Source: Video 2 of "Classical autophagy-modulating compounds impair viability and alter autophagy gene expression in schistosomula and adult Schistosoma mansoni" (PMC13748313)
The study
The authors culture Schistosoma mansoni (BH strain) larvae (schistosomula) and adult worms with compounds classically used to induce or inhibit autophagy in other organisms, and test viability, appearance, movement and expression of autophagy genes.

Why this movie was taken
It is one of eight films of schistosomula after 120 h in culture. This one is the vehicle control: larvae made by mechanical transformation of cercariae, cultured for 3 days, then kept for 120 h in medium with DMSO, the solvent for most of the compounds, and no test compound. The other films show medium alone, five test compounds and auranofin (positive control). Single panel, transmitted light, inverted microscope, 10x objective; no fluorescent marker or stain is mentioned for these films, so the pink colour does not report a label. The film appears to be a short recording at the 120 h point, not a 120 h time lapse; frame interval and duration are not given. No scale bar or clock is visible.

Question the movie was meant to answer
What do the shape, appearance and movement of schistosomula look like after 120 h with vehicle only?

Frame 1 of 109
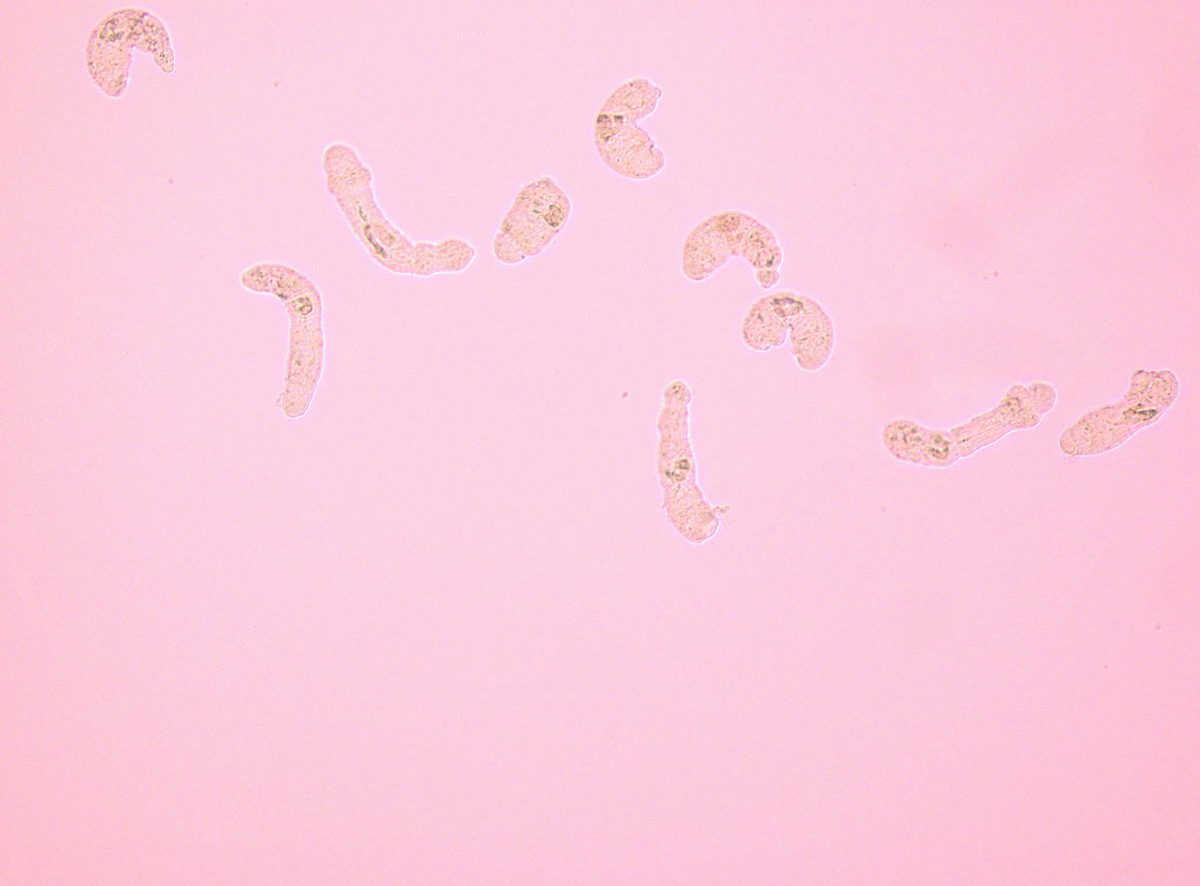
Each of these ten animals is a schistosomulum, the stage a cercaria becomes once it loses its tail and enters a mammalian host. A living syncytial tegument covers the body, and beneath it circular and longitudinal muscles squeeze against the soft, fluid-rich tissue: circular contraction makes the larva long and thin, longitudinal contraction makes it short and thick, and one-sided contraction bends it. In a host, larvae at this stage probe and thread through skin and then lung vessels by this means. In these larvae, about eight days old including the 120 h in DMSO, muscle, nerve and tegument must still work together if the solvent is harmless, which makes them the baseline for judging the test compounds.

The larvae are caught in different states of contraction: several are stretched out with local constrictions, one is short and stout, and four are folded into a C. Their bodies are translucent with smooth, mostly continuous margins, suggesting an intact tegument rather than the dark, granular look typical of dying schistosomula. Dark material in the mid-body probably lies in the developing gut. One larva has a small tuft at one end, either adherent debris or shed surface material. Posture suggests active muscle, but only later frames can show movement.

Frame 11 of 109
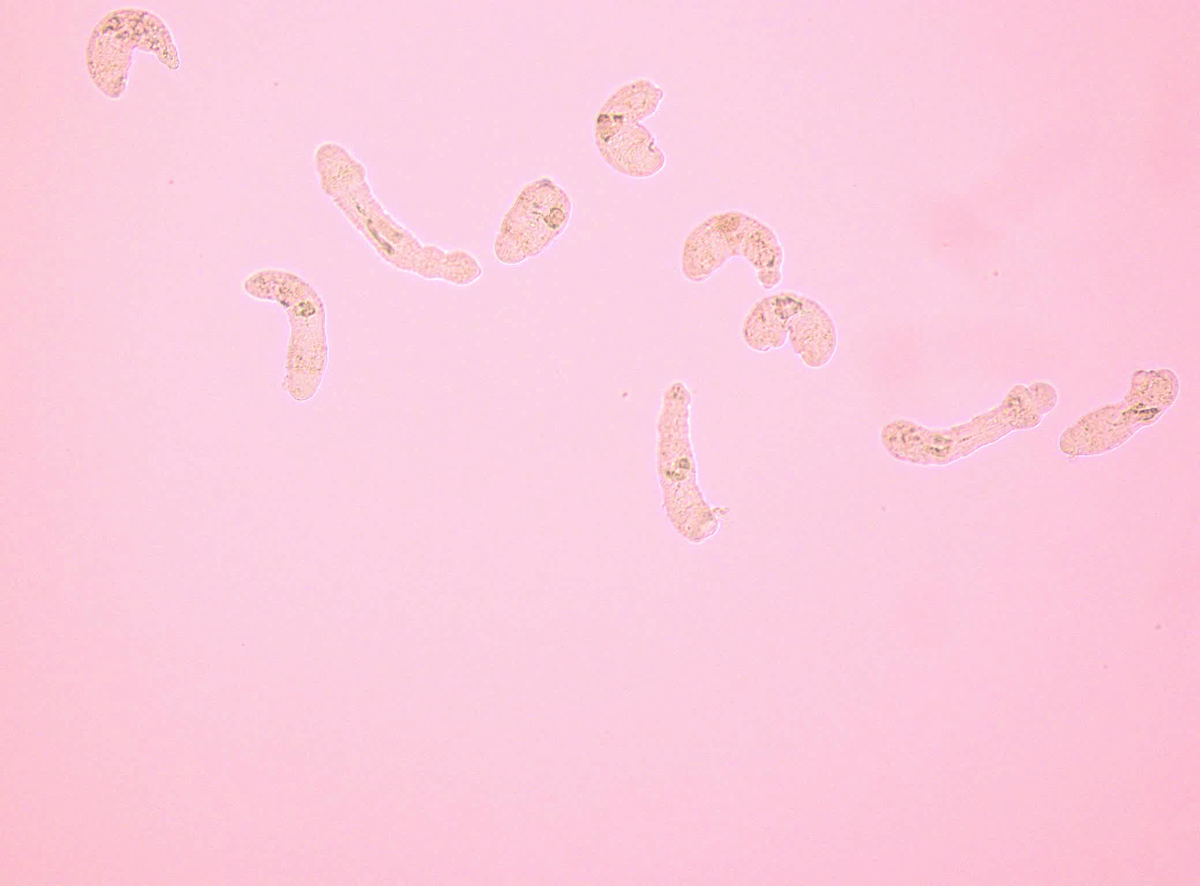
The larvae's neuromuscular system is working: at least two schistosomula actively change shape while close neighbours barely move, which argues against fluid flow or stage drift. The bent larva nearest the left edge shortens by roughly a seventh, mostly early in the interval. Its far end draws in toward the mid-body and the trunk thickens slightly, as expected when longitudinal muscle contracts around a nearly constant volume. The long larva beside it steadily opens its bend into a shallower curve and lengthens by about 5%, probably because longitudinal muscle relaxes on the inner side, contracts on the outer side, or both. Its dark gut region changes shape with the body, probably carried passively by the wall.

The waisted larva on the opposite side straightens slightly and its narrow waist fills out, consistent with local circular muscle relaxing. The folded and stout larvae mostly hold their postures, so activity is uneven and not synchronised. No larva travels, and these small changes in place leave the body outlines intact.

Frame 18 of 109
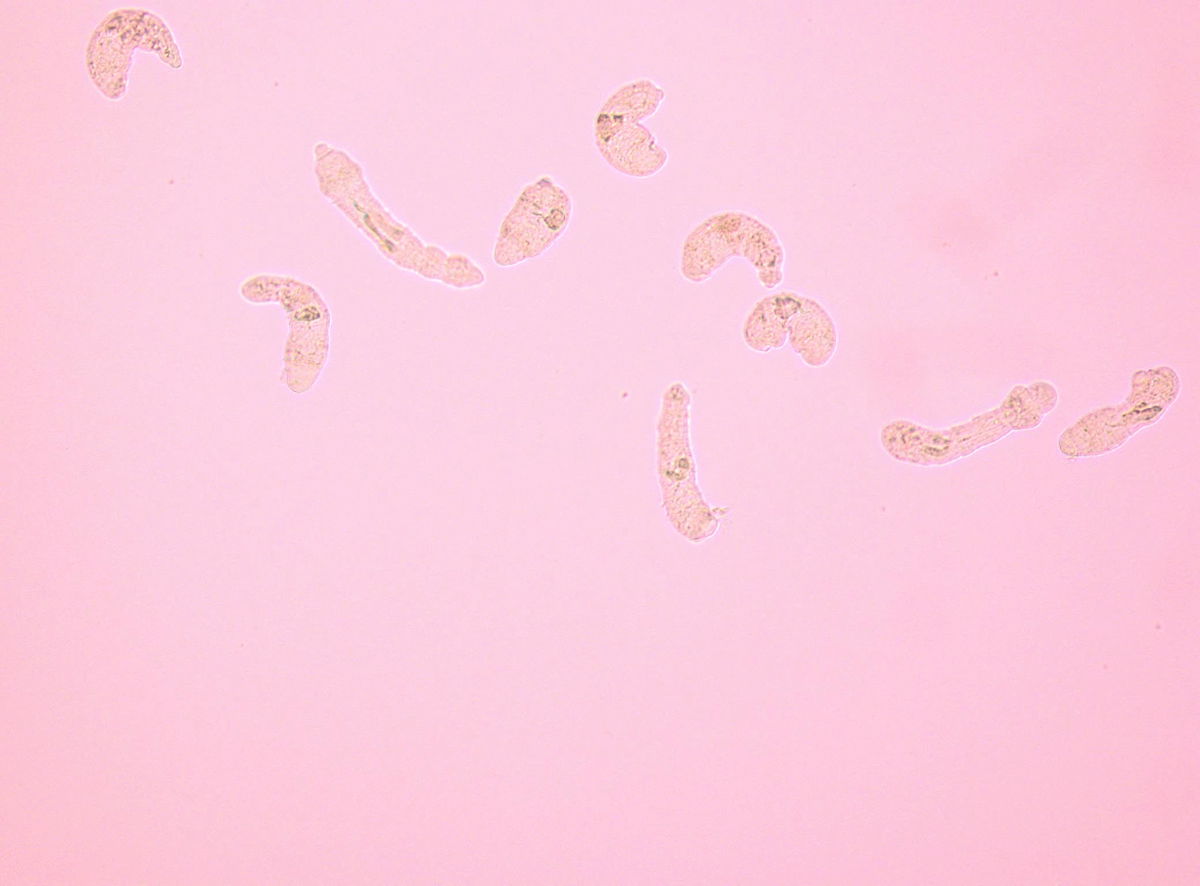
The larvae are now mainly moving their body ends, which suggests local control of the wall muscles. The long larva reshapes its upper, blunt end, which narrows to a small tip mostly late in the interval, while its opposite end tapers and the swellings there flatten. Because the narrowed tip hardly advances, local circular muscle contraction is more likely than whole-body extension; if this is the head end, retraction of the head organ could look similar. This larva still keeps a shallow curve.

The bent larva nearest the left edge gradually sharpens its bend as its shorter arm swings outward and its far end draws in slightly, consistent with stronger longitudinal contraction on the inner side. The stout larva pushes out a small nub at one end and tapers at the other. The C-shaped larvae barely change, and no larva crawls, so the vehicle-treated animals remain contractile but show little locomotion.

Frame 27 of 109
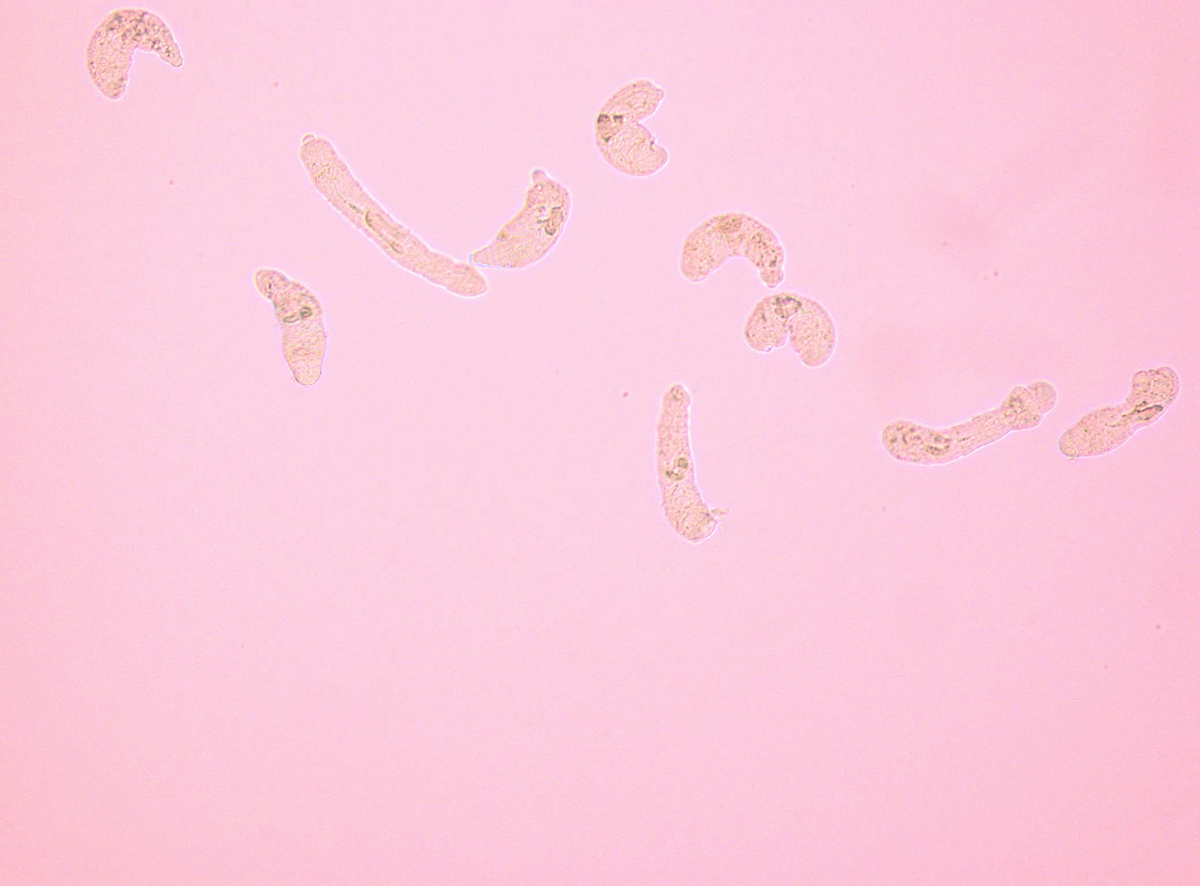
The three most active schistosomula now run different motor programs side by side, so muscle drive is set within each animal rather than by a shared disturbance. The long larva lengthens by about a sixth in the first half of the interval, led by its nubbed end, then eases back to a net gain of roughly a tenth. Its swellings smooth into an even cylinder, as expected if circular contraction spreads along the trunk while longitudinal muscle relaxes. The tissue behind its small terminal nub broadens into a rounded end that the nub now caps, so the narrowing was limited to the tip region and most of it reverses while the nub itself stays out as a low cap.

The stout larva follows, drawing out a thin point that reaches or nearly reaches its neighbour, then extending the opposite nub and bending; its gut region deforms with it. The bent larva does the reverse: its shorter arm pulls in and swings into line, fastest at the end, leaving it straighter and about a fifth shorter. Stronger longitudinal contraction on the outer side probably explains both changes. The other larvae largely hold their postures, and none clearly crawls away.

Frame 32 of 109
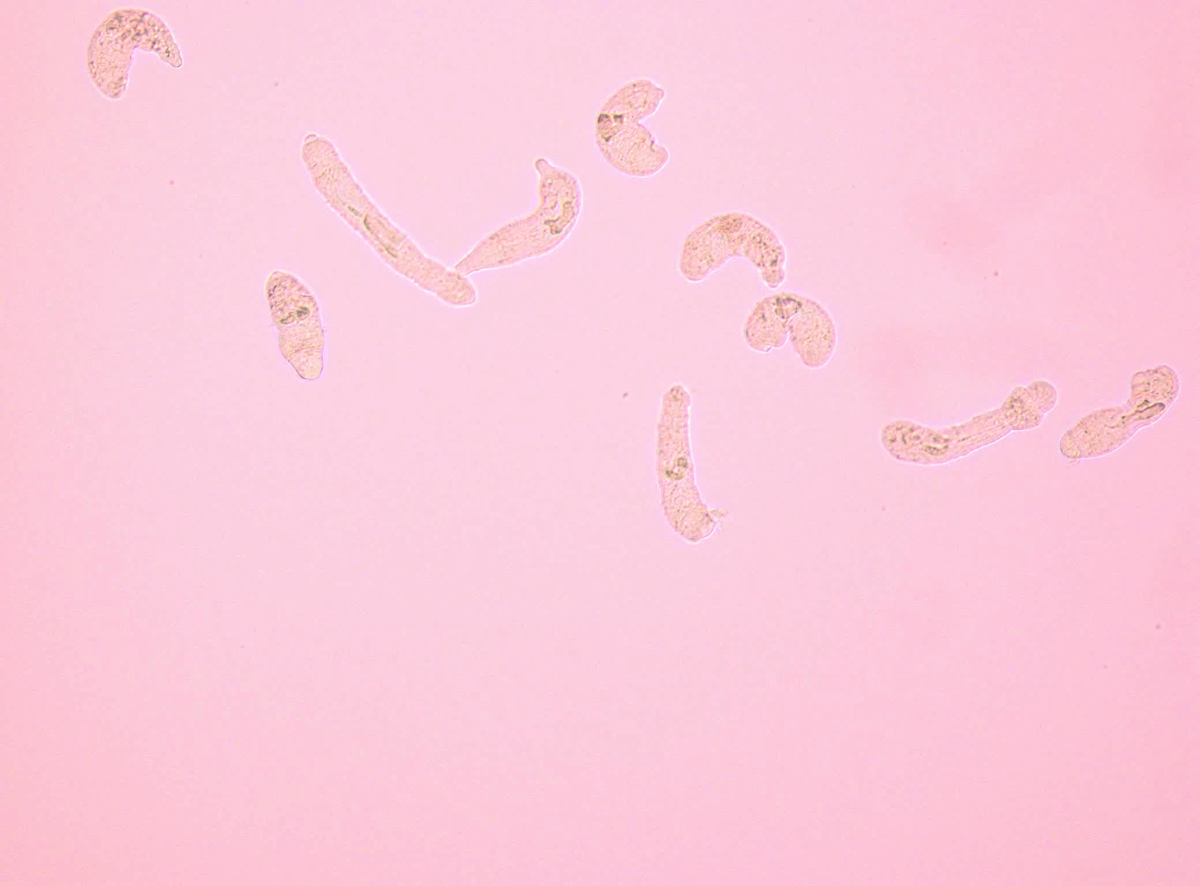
The stout schistosomulum is now in a strong extension, so vehicle-treated muscle can still produce large, fast shape changes. This larva lengthens by roughly a quarter to a third, mostly at its tapered end, where the trunk draws out into a slim cone. Circular muscle there probably contracts while longitudinal muscle relaxes, pushing tissue along the body, and its nub extends on a narrower neck. The dark gut region bends with the curved half.

The slim tip reaches its neighbour's flank and appears to stay in contact as it advances. The long larva's nearby end swings away in the same direction while its overall length hardly changes. The tip may be pushing it, but active bending by the long larva could look the same.

The leftmost larva keeps straightening and shortening into a compact spindle as its projecting end draws into line, then holds almost steady. The remaining larvae barely change.

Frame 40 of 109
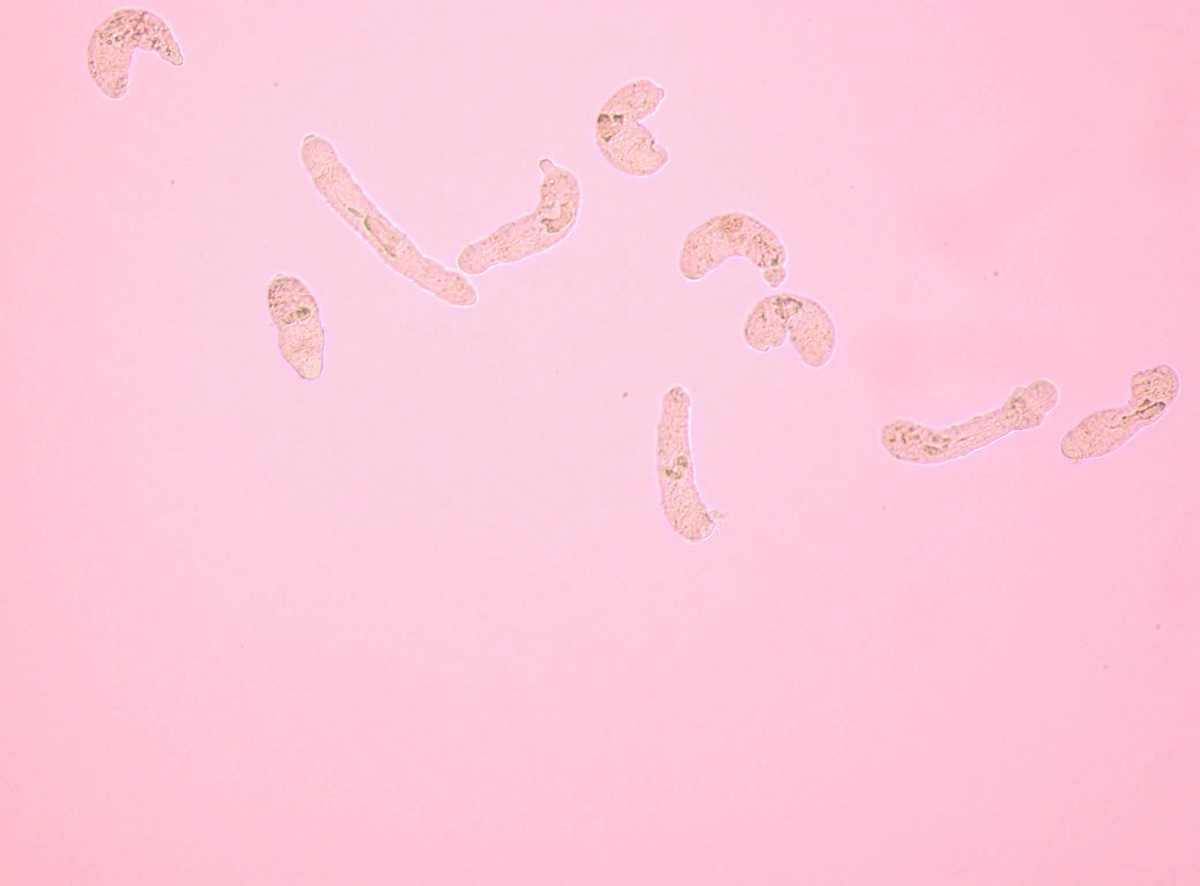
The stout schistosomulum reaches the limit of its extension, and the muscles of its probing tip let go before the rest of the arm shortens. The slim cone broadens over the interval into a blunt, rounded end, while the larva loses almost none of its length. Circular muscle there has probably relaxed, letting tissue flow back into the tip while longitudinal muscle has not yet pulled the arm in. The opposite nub stays out on its neck and the gut-bearing half stays bent, so the two ends remain under separate control.

The blunt tip still lies against or very near the long larva, whose adjacent end keeps its new position. That lack of spring-back fits active bending slightly better than an elastic push, but does not settle the question.

The leftmost larva holds its compact spindle with only a slight change in its dark gut region, so its shortened state is sustained. The remaining larvae keep their postures with smooth margins.

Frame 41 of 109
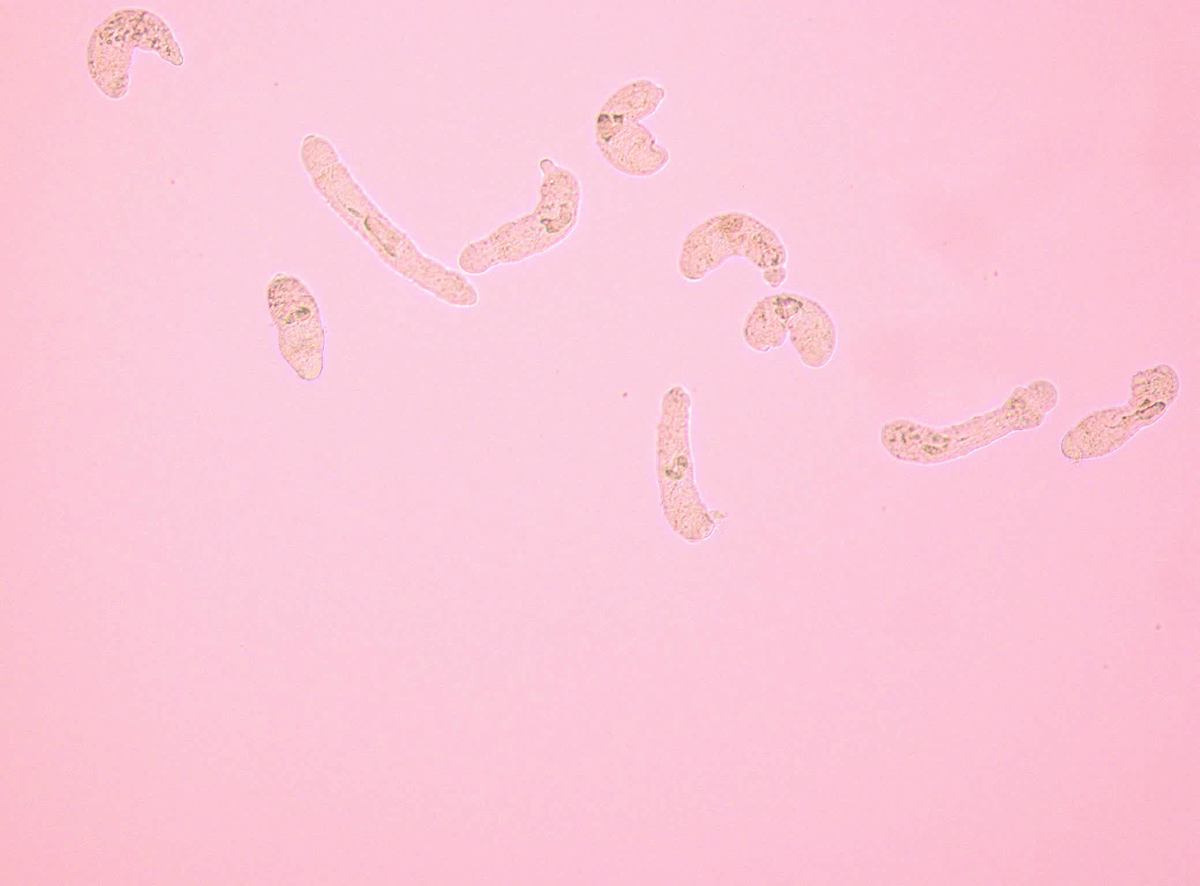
The schistosomula did not visibly change shape over this single-frame step. The stout larva keeps its blunt end against or very near the long larva, with its opposite nub still out, and the leftmost larva stays a compact spindle. Their wall muscles are therefore holding their state or changing too slowly to register between neighbouring frames, and no larva makes a sudden twitch. The larva with the tuft also holds its gentle curve, and the tuft stays attached at the same end, which does not settle whether it is debris or shed surface material.

One still step says nothing against the viability of these vehicle-treated larvae, given the clear contractions already seen.

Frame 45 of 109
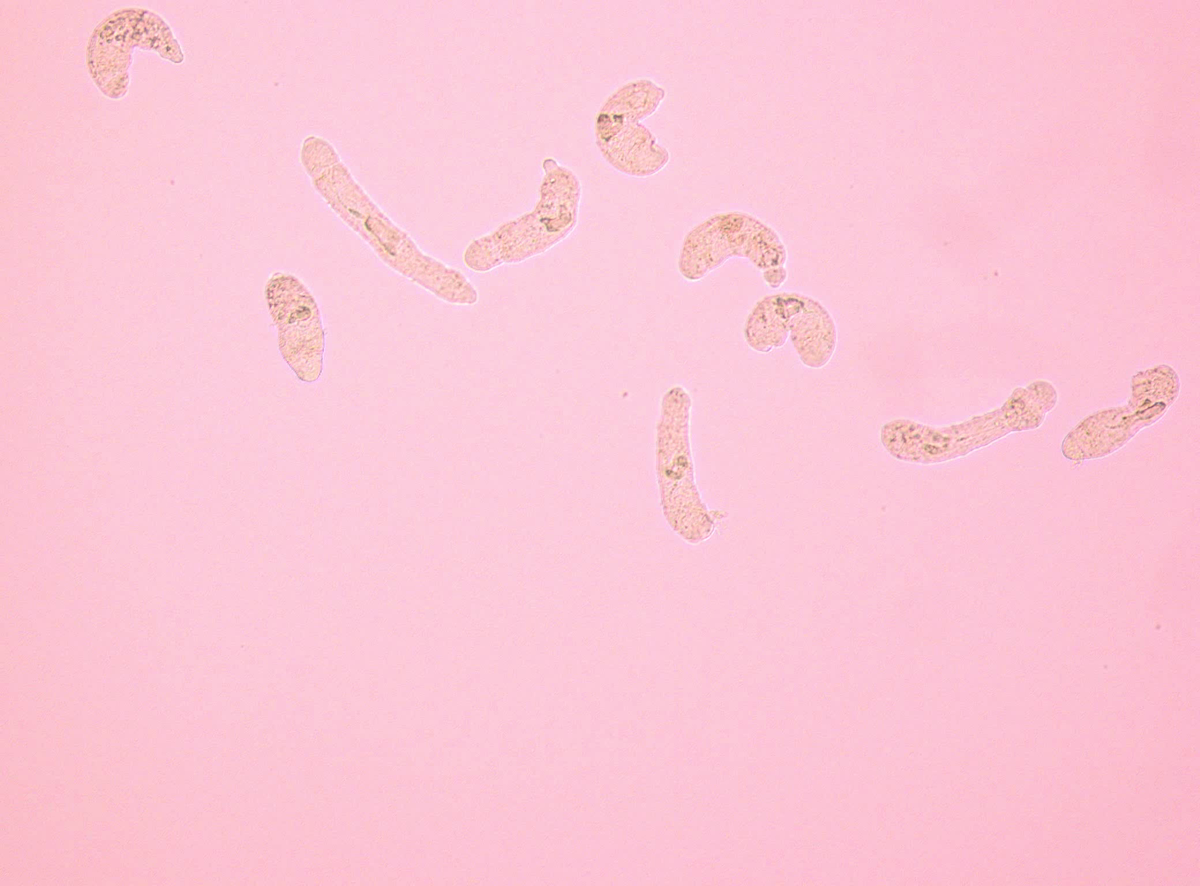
The stout schistosomulum continues its slow recoil, with longitudinal muscle probably drawing the extended end back. Its rounded tip withdraws a little in each frame, for a total of about 5% of body length. The opposite nub and bent, gut-bearing half stay almost fixed, so the shortening is confined to one arm.

The tip now stands clear of the long larva, whose adjacent end does not swing back. This weakens the idea that continuing pressure held that end in place, and fits muscle tone in the long larva itself. It does not exclude an earlier push, because a relaxed body could stay where it was moved. Along its lower half, the long larva's even cylinder becomes slightly waisted, probably through mild local circular contraction.

The leftmost larva holds its compact spindle, and the others barely move, so vehicle-treated larvae remain contractile but spend long stretches in sustained postures.

